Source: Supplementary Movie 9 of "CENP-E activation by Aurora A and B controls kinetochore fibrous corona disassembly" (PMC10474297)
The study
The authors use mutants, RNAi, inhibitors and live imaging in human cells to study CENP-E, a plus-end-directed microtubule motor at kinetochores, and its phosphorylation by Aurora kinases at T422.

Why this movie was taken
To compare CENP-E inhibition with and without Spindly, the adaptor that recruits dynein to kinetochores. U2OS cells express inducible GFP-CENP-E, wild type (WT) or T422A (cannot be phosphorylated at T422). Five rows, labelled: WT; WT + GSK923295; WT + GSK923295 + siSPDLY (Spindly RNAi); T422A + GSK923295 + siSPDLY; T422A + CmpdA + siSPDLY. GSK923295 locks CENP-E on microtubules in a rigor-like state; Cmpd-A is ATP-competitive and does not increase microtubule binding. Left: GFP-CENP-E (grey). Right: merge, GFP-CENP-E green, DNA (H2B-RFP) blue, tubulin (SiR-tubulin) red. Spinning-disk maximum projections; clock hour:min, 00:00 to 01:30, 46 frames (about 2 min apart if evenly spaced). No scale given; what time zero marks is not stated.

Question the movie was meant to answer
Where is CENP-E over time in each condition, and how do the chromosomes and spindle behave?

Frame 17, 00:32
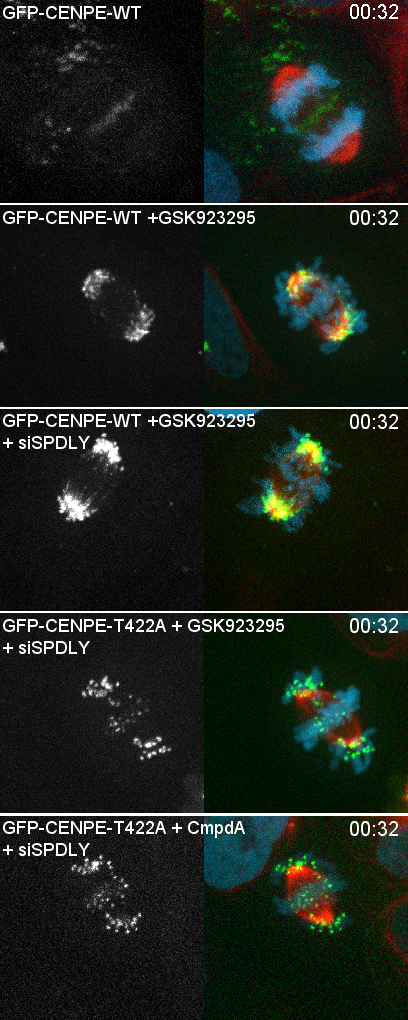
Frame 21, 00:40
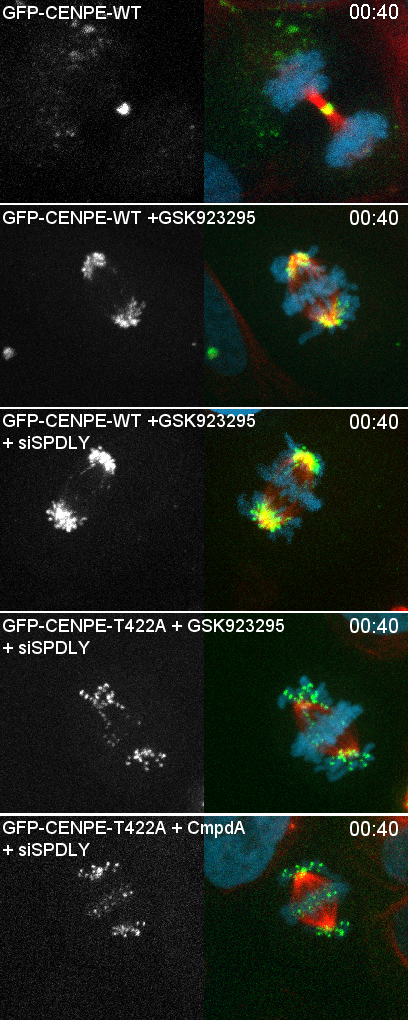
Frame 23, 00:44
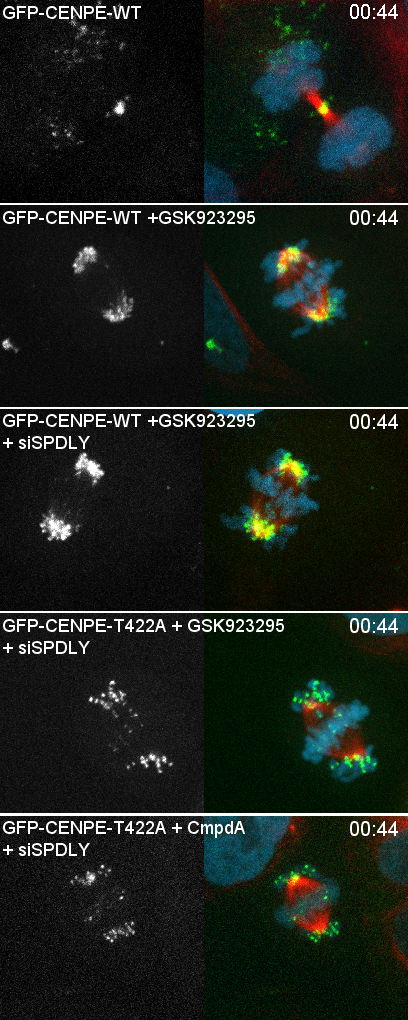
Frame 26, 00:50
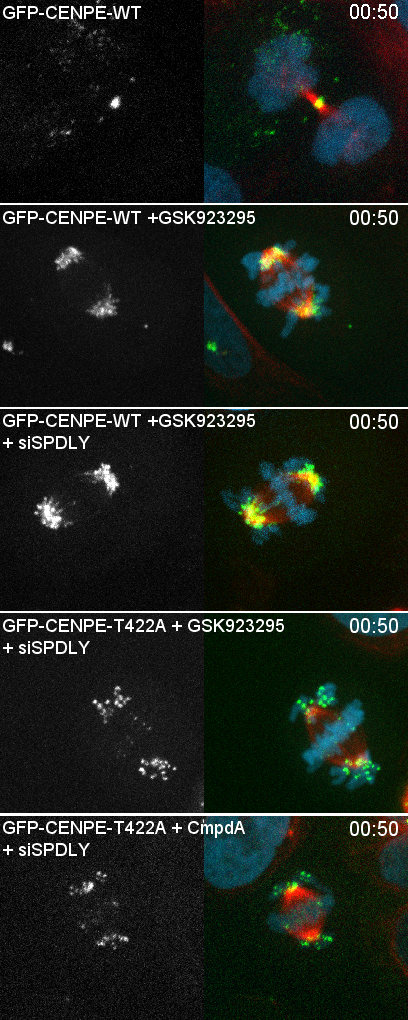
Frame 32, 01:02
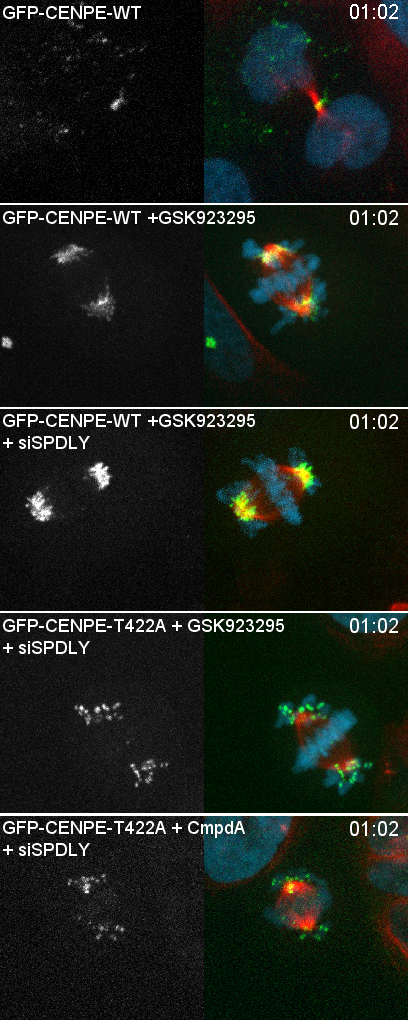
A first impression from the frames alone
Chromosomes gather at the equator while polar CENP-E stays large and bright, so motor may be left behind at the poles. Frames: around 00:30-00:40 much chromatin lies around both poles. By about 01:00 most of it forms a plate with almost no CENP-E, and only a few arms project beside each pole, yet the polar CENP-E masses remain extensive and very bright. Known: CENP-E is normally released at attachment, with Spindly-dynein stripping as a main route. Inference: some escaping kinetochores may have left rigor-locked motor on polar microtubules without Spindly, so the clusters would not be kinetochores alone. Alternatives are tightly packed kinetochores that still account for all the signal, continued recruitment to the few that remain, and display saturation hiding a fall.

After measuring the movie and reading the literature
Locked motor stays at poles as chromosomes leave
In the one cell shown with the motor CENP-E drug-locked onto microtubules and Spindly depleted, most chromosomes reach the spindle middle while a large but shrinking share of the motor stays at the poles, an accumulation the source paper already reports and attributes to microtubule flow.

Two tests the claim needs could not be run: no centromere marker is present, and the GFP display is saturated. The third, polar CENP-E against polar chromatin, is mixed.

CENP-E normally carries chromosomes away from spindle poles and is later removed from attached kinetochores, partly by dynein through Spindly. Here GSK923295 locks it onto microtubules and Spindly is depleted. There is one cell in this condition. Its polar share of chromatin falls from 61% to 36% between frames 16 and 34, and a plate forms with little CENP-E. That part of the observation is right. The masses remain bright, but polar CENP-E falls by about 40%, probably more given saturation.

Is more motor kept than chromosomes? Over frames 15-17 to 32-34 the ratio rises 1.14-1.57 in six of six definitions, but not in the T422A row with the same drug and siRNA (0.77-0.95). Against this, the rise happens before frame 25, when saturation is heaviest. Afterwards CENP-E and polar chromatin fall together (0.91-1.08), and the Spindly-positive GSK923295 cell shows its own late rise (1.26-1.51). The reader's refuting condition is therefore met for the later half.

Form gives separate evidence. The masses are smoother than the dots in both T422A rows with Spindly depleted, even after those rows are brightened and clipped. Faint CENP-E lines follow spindle fibres in frames 18-22. In Movie 7, one of one cell with GSK923295 and no nocodazole builds polar CENP-E with its chromosomes aligned, but Spindly is present there.

I favour a mixture of remaining polar kinetochores and locked motor on polar microtubules, at about 0.7 for this cell. Crowded kinetochores alone stay possible. Transport by flux was not measured here, and the reader's idea that departing chromosomes leave motor behind at the pole was not seen happening.

The accumulation is already in the source paper: it states that GSK923295 gathers CENP-E at poles without kinetochore dynein, citing this movie, with CENP-C co-stained monopoles, pole/total ratios of 1.33 against 1.03 for Cmpd-A, the same live condition, a flux-slowing test and a model. PMC10630089 independently found dynein-independent polar CENP-E under GSK923295 and proposed flux. What remains is a one-cell time course, of low interest.

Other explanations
1. Crowded kinetochores alone, about 0.25. For: CENP-E and polar H2B fall together after frame 24, dots in the masses, polar arms. Against: row 4 has a similar polar H2B share (0.34-0.41) with sharp dots, even after clipping; 120 randomly crowded spots give 0.74 against 0.64 observed. That simulation uses an assumed spot width.
2. Saturation making the early excess. For: the excess arises only while saturation is heaviest. Against: re-clipping at half the ceiling changes the CENP-E fall by 0.04. Not excluded, and it does not explain smoothness or streaks.
3. Continued recruitment to remaining polar kinetochores: no net gain (total CENP-E falls 39%); partial exchange not excluded.
4. Residual Spindly or other dynein: not excluded in this cell. The blot shows residual Spindly is small in T422A cells, and Cmpd-A accumulation is lost with Spindly RNAi.
5. Bleaching or focus: total H2B falls 20%; cannot make fibre streaks.

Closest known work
Nearest: PMC10474297 (source, opened): same condition, result and mechanism. What is left as new is only the time course of CENP-E against polar chromatin in 1 cell, which adds little.
PMC10630089 (opened in passages): GSK923295 with STLC moves CENP-E from kinetochores to the pole, not through dynein; ZW10 RNAi has no effect on it; poleward flux proposed; BUBR1 and ZWINT-1 do not follow. Differs: monopoles, RPE1/HeLa, ZW10 not Spindly RNAi.
PMC12540835 (opened in passages): congression movement is similar with or without CENP-E activity once started; fits the gradual plate. Passages read do not treat a polar CENP-E pool.
PMC10711656 (opened in passages): corona shedding by dynein; background.

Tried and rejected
First pole-fitting script failed and was replaced. Polar dot counts (row 3, 40 to 27) rejected as kinetochore counts because of crowding. Row 5 polar H2B was unstable and Movie 8 WT + Cmpd-A failed in five of six settings. My first draft read the whole-window ratio of 1.14-1.57 as lasting retention; splitting the window showed no further rise after frame 24 and a late rise in row 2, so I lowered the probability. No bleach correction and no streak speed: no stable GFP reference, no scale, rotating spindle.

